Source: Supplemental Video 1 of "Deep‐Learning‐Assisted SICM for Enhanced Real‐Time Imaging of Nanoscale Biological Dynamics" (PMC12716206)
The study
SICM maps the surface height of cells in liquid with a nanopipette that senses ionic current, without touching the sample or using light to form the image. The authors skip some scan lines and use a neural network (Partial-CNN), trained on earlier SICM images, to fill in the missing lines.

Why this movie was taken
It applies the method to living cells over a long session. The cells are SH-SY5Y human neuroblastoma cells, kept at 37 °C with controlled CO2. No treatment or fluorescent marker is described. Each frame is a single-panel topography image with about 30% of lines skipped and reconstructed, shown as a 3D colour rendering. Colour probably follows height (dark red low, yellow to white high), but no colour key is given. The printed clock (h:min:s) runs from 00:00:00 to 09:01:48 over 43 frames, roughly 13 min apart. Lines are scanned one after another, so a frame is not an instantaneous snapshot. No scale bar is visible in the frames supplied.

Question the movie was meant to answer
What do the shape, position and surface of living neuroblastoma cells look like over about nine hours when imaged this way?

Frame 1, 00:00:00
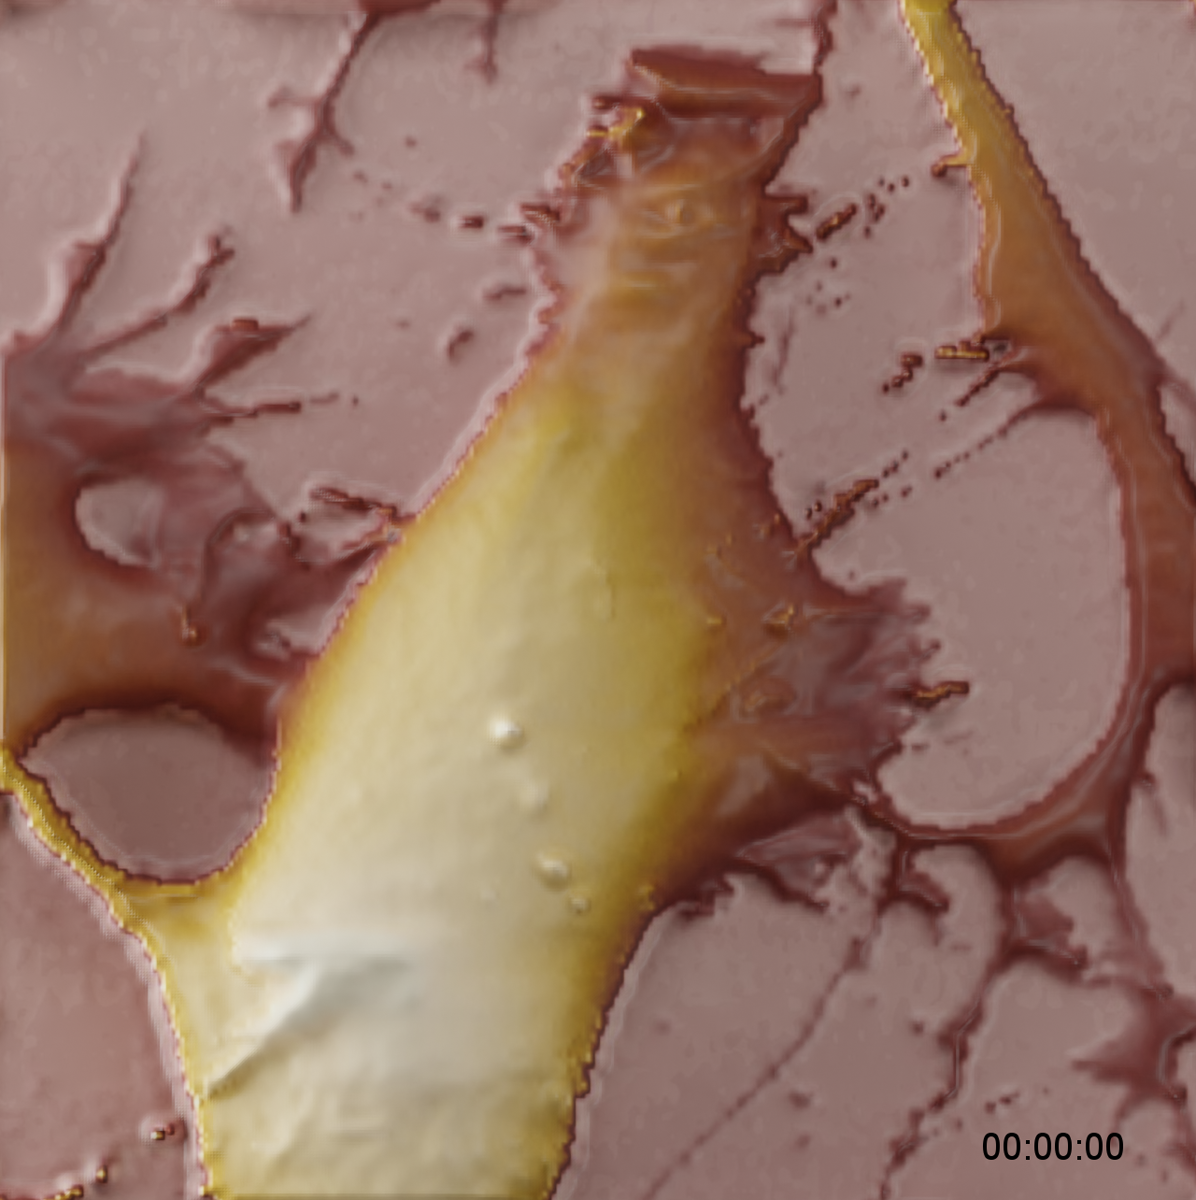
The system is a small group of living SH-SY5Y neuroblastoma cells, a neuroblast-like line that crawls, spreads and grows neurite-like processes. From other work, actin polymerisation pushes out their lamellipodia and filopodia, microtubules stiffen the longer processes, and adhesions with myosin tension hold or retract them. With no treatment described, the session probes how this machinery reshapes undisturbed cells over nine hours; molecules are not labelled, so only surface height is read directly.

At the start the cells are well attached, spread and polarised. The central cell has a tall body, probably lifted by its nucleus, which slopes down into a broad process ending in a low, ruffled tip. A thin, ragged lamella spreads from its flank toward a neighbour's curved process, suggesting active protrusion there. Fine filopodia-like spikes reach across the bare substrate; some look dotted, perhaps because they moved between scan lines or fell on skipped ones. The neighbour on the opposite side extends a branched, finger-like margin, and narrow processes link the cells, though height alone cannot show junctions.

A few small bumps on the cell's upper membrane could be short protrusions, small blebs or attached particles. The sharp crease near its highest part may be a membrane fold, a border with an overlapping cell, or movement during scanning.

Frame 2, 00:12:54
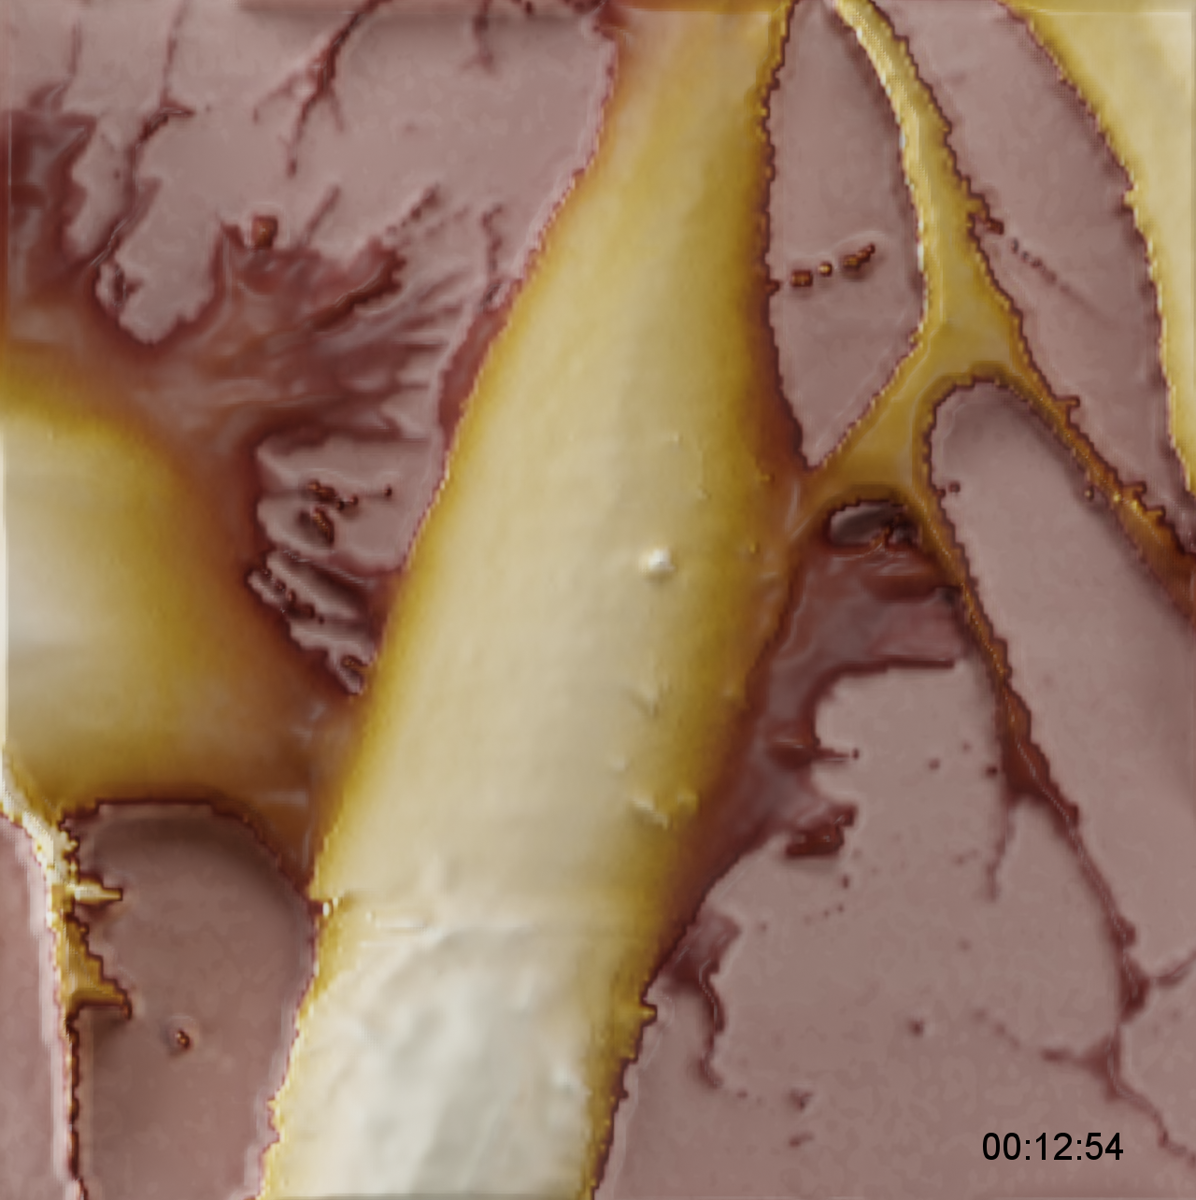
The cells are migrating and remaking their contacts, rather than only ruffling in place. Fine branched strands on the bare substrate beyond the central cell's front have barely shifted, so stage drift cannot explain the movement. Within 13 minutes the central cell's thick body has replaced its low, ruffled tip, and the front has passed out of view. Actin-driven protrusion with myosin pulling the body forward probably underlies this, though a per-frame height scale could exaggerate the thickening.

The finger-edged neighbour has also moved in: its taller body follows the low margin, which now spreads many thin ribs toward the central cell. On the other flank, the curved process has become a Y-shaped branch whose arm meets the central cell just above its shrunken lamella.

Below the finger-edged neighbour, the slender process has separated from the central cell, leaving short spikes across the gap, probably retraction fibres or new filopodia. Whether the membranes had been adherent or merely touching remains unknown.

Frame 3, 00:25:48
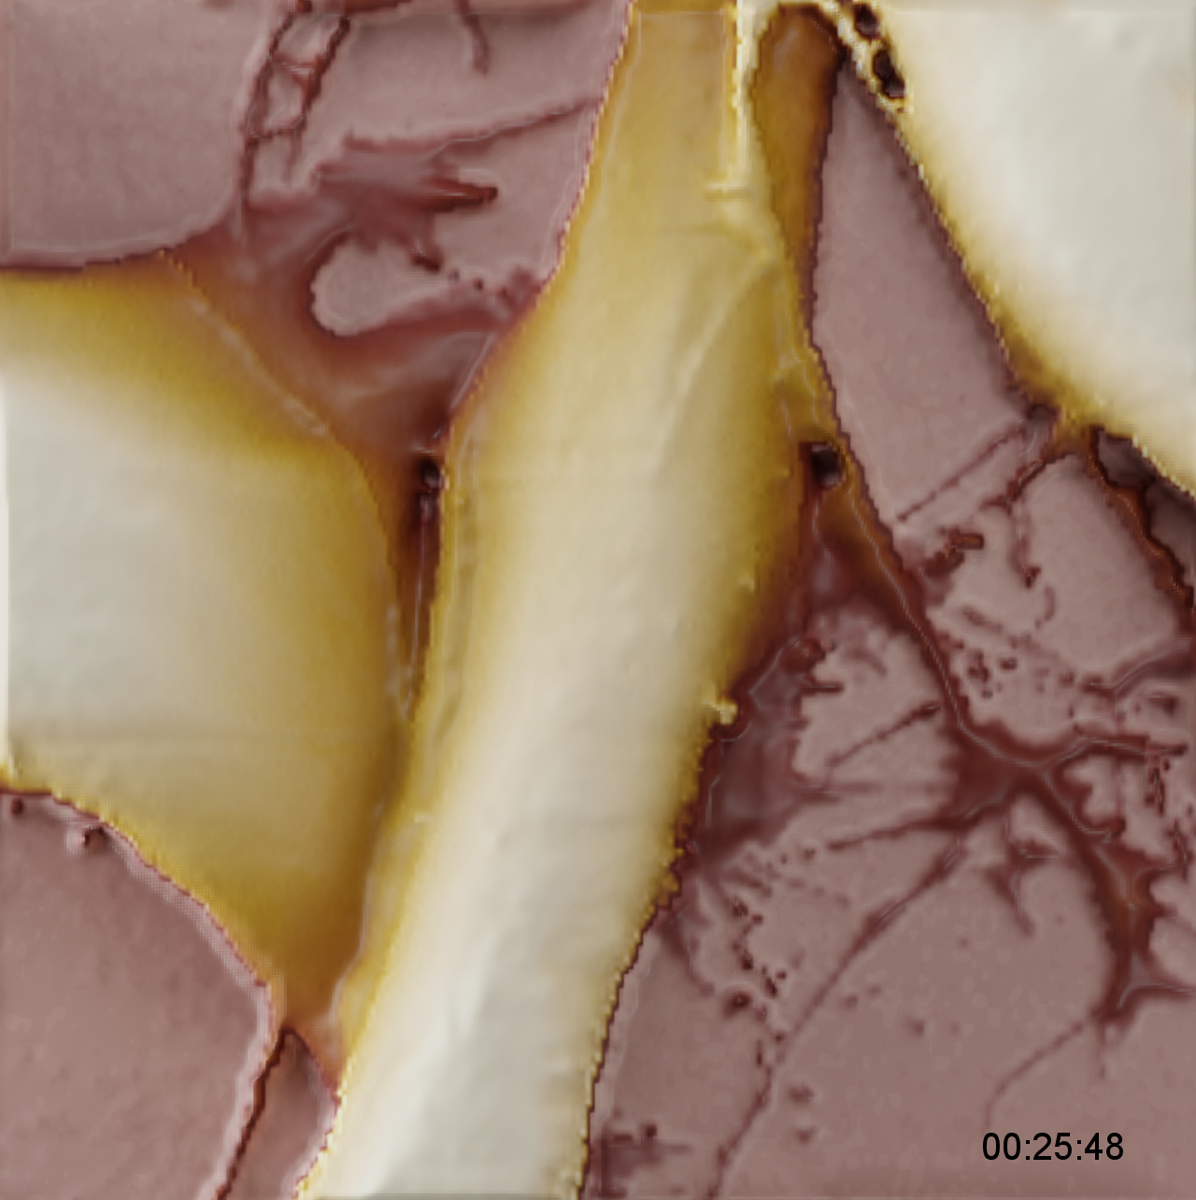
The cells are pulling into closer contact, replacing finger-like touches with long shared borders. The finger-edged neighbour's tall body has advanced over the ground its thin ribs held, and now lies along the central cell's flank, leaving only a narrow slit. Its outer lamella has withdrawn, leaving a smooth concave edge and ladder-like strands that are probably retraction fibres. Probing, adhesion and then actomyosin-driven body advance would fit this sequence; cadherins may hold the border, but height cannot show that.

On the other side, the Y-shaped branch has nearly closed its gap with the central cell and appears to lie against its flank, as if zipped alongside. Its outer arm no longer joins the fork, while the bulkier neighbour beyond has moved inward. Where the remaining arm meets the substrate strands, which still hold their main junction, it has thickened into a spiky, growth-cone-like fan, suggesting renewed local protrusion.

The central cell's crease has vanished, making a stable cell border there less likely.

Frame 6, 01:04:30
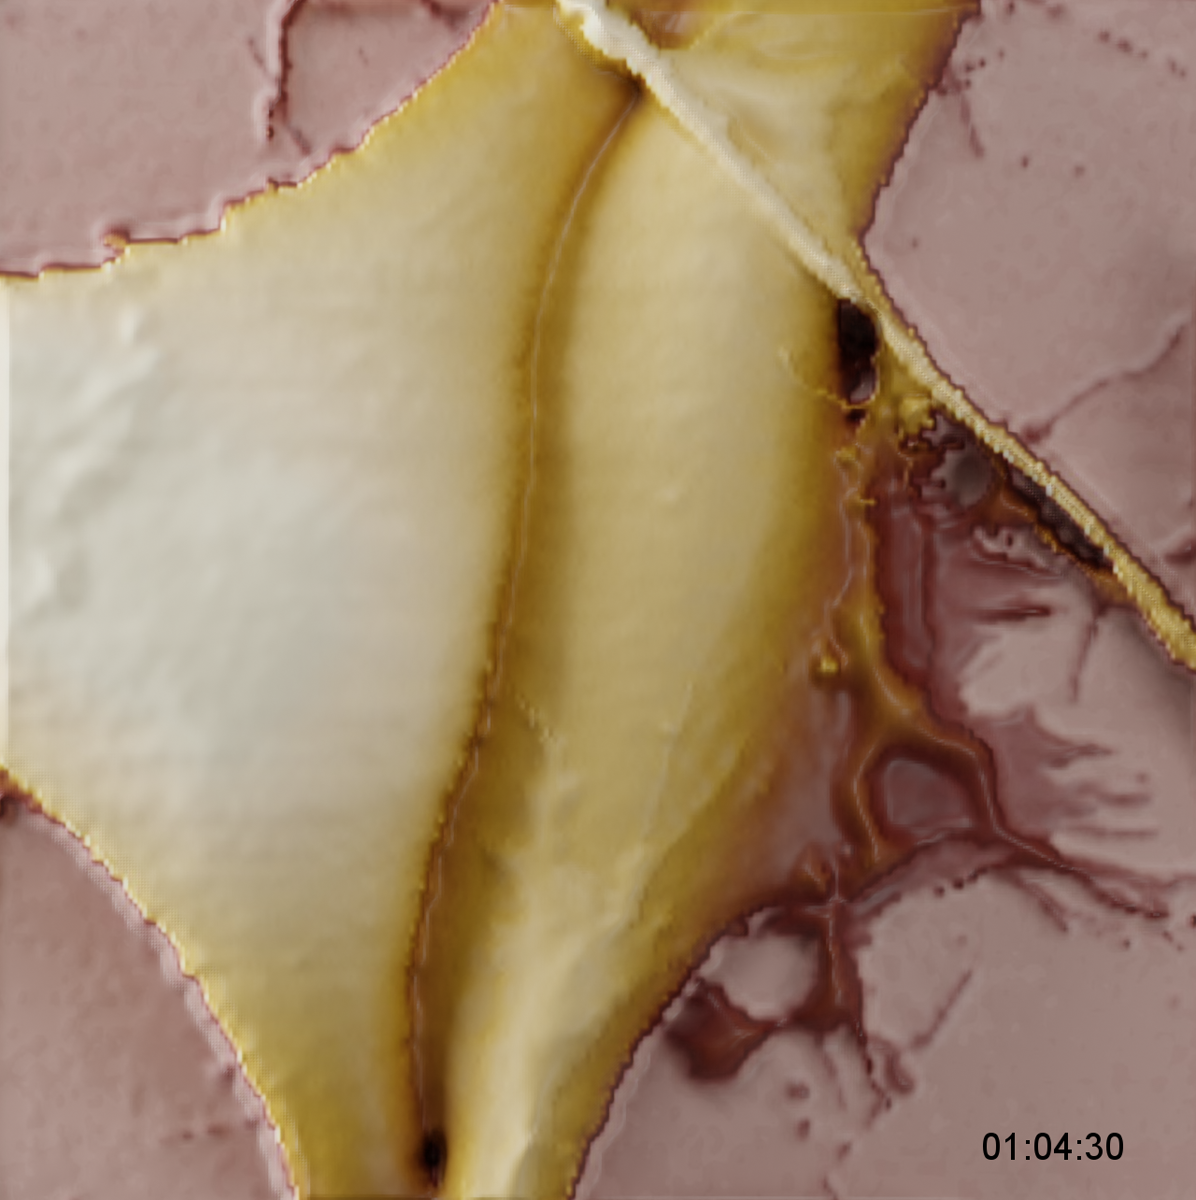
The two large cells have joined flank to flank, while a third has drawn itself out into a taut process. The finger-edged neighbour spread forward over the bare gap, which narrowed to a small window and then closed, leaving one continuous furrow between the cells. A furrow that persists as both cells change shape suggests adhesion, perhaps through cadherins, though tight packing would look the same.

The bulky neighbour's earlier inward move did not last: its body tapered and left view within about 26 minutes, leaving a thin, straight cable that now crosses over the central cell. The straightness implies tension, so this is probably a trailing or neurite-like process stretched between anchored ends.

The central cell's free flank put out a low lamella, largely withdrew it, then spread a broader one in the last 13 minutes, reaching the remodelled strand network. Such cycles fit actin protrusions that collapse unless adhesions hold them. Oblique ridges on its lower body may be membrane folds or underlying bundles.

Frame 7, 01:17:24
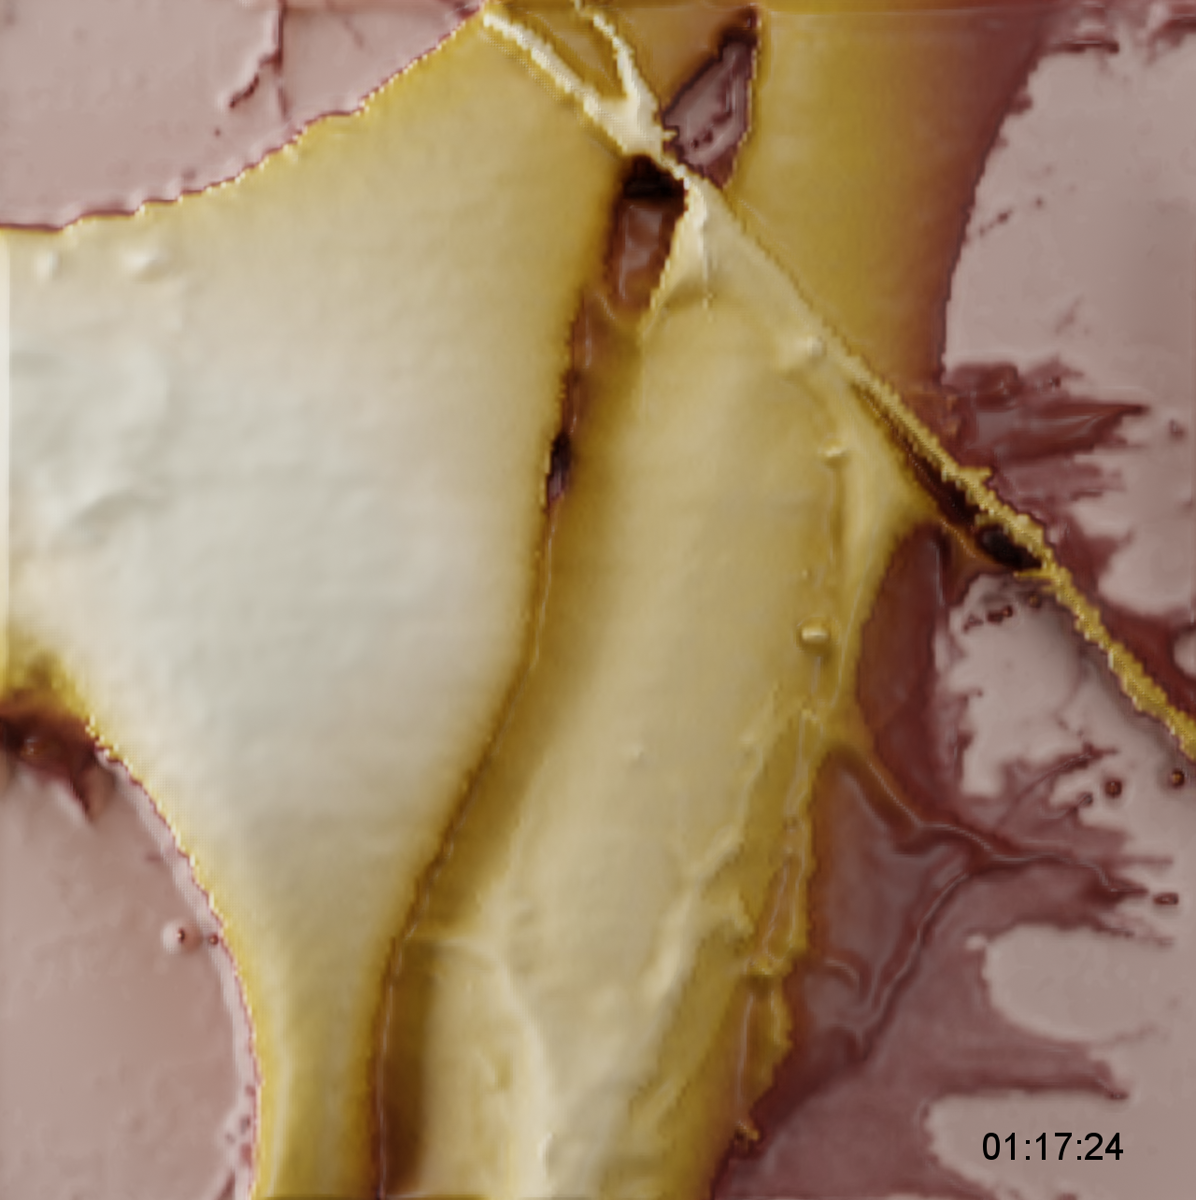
The central cell is letting go of its neighbour at one end while gaining ground on its free side. The furrow between them has split open near the cable, exposing a low floor, with a second small slit further along, but the rest stays closed. That weakens my earlier adhesion reading: contact there was either loose packing or junctions too weak to resist pulling.

The cable is probably part of the pull. The central cell's end narrows to a raised peak joined to it, like a membrane tented over a taut tether, though retraction by the cell's own myosin would look similar. The cable has also shifted, forked at its upper end and grown short filopodia-like spikes.

On the free flank, the thick body has widened, and a lamella with lobed, finger-like fronts has covered much of the old strand network, probably through actin-driven spreading. Beyond the cable, a broad cell region has spread too; a new window beside it suggests, but does not prove, a separate cell.

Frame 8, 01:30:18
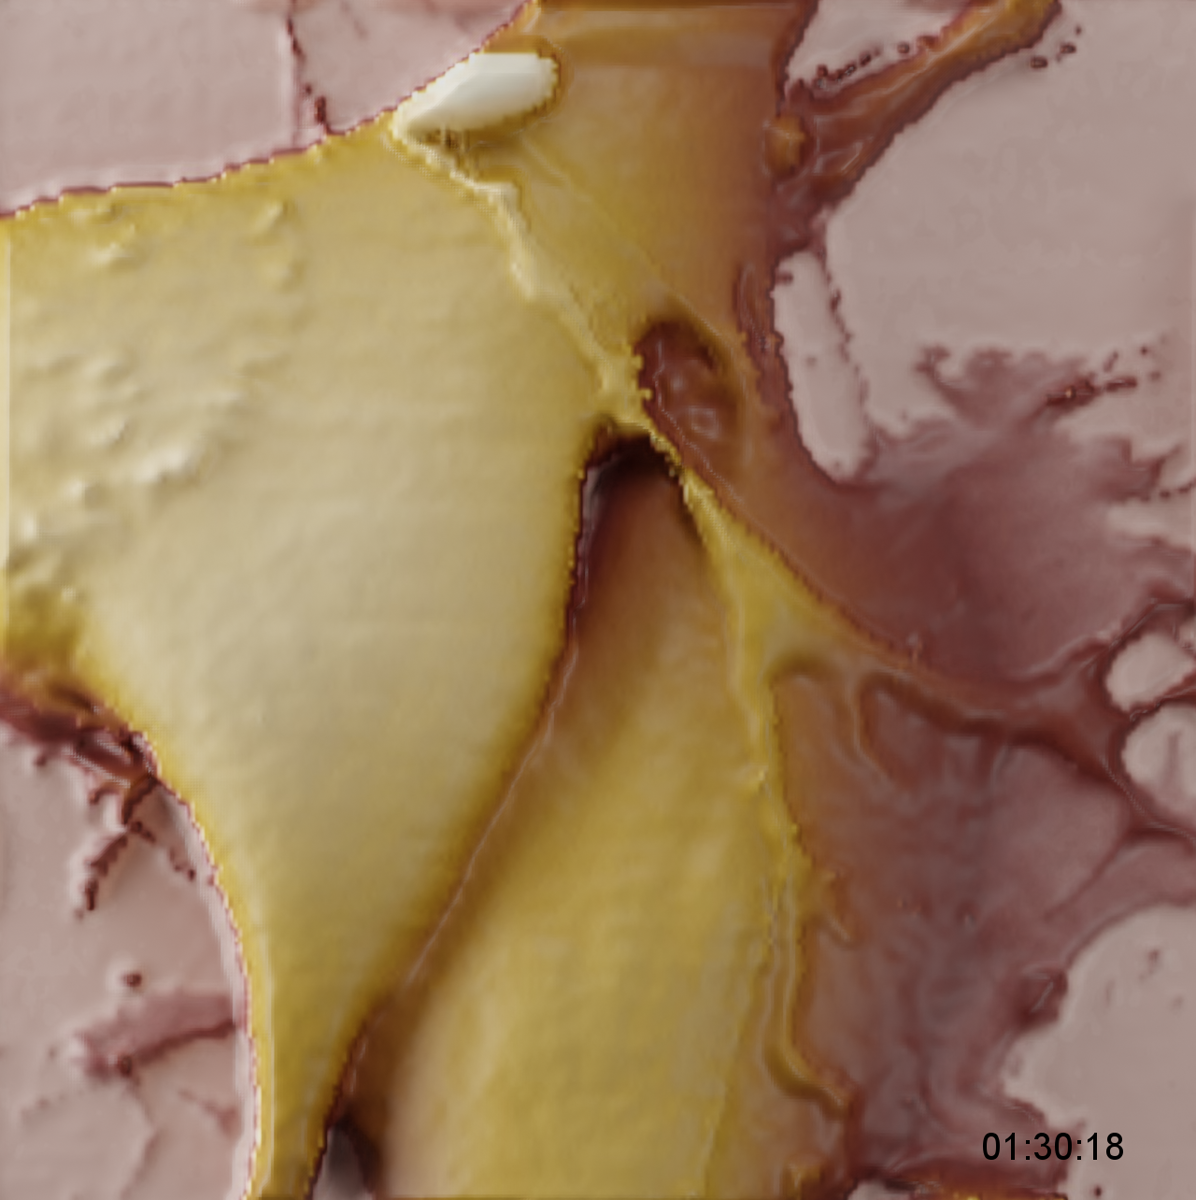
The taut cable has lost its outer span, and the cells it crossed are relaxing and spreading. Beyond the central cell that stretch is gone, while the part lying on the cells is now a kinked ridge. This suggests that an anchor let go and the process recoiled or was reabsorbed, although sinking onto the membrane would look similar. A tall, smooth lump has appeared near the cable's former fork. It could be recoiled process material, a bleb or a passing fragment; if it stretches the height scale, the general drop in cell height is unreliable.

The central cell's tented peak has given way to a low, sloping end set further back, widening the cleft with its finger-edged neighbour. That fits the earlier idea of cable pull. The furrow has also opened at the far end, so contact persists mainly in the middle.

The region beyond the cable has sent a broad, low lamella across the cable's former path toward the central cell's flank, enclosing a bare gap, probably through actin-driven spreading. The finger-edged neighbour's upper membrane has sprouted clustered bumps, perhaps ruffles or microvilli.

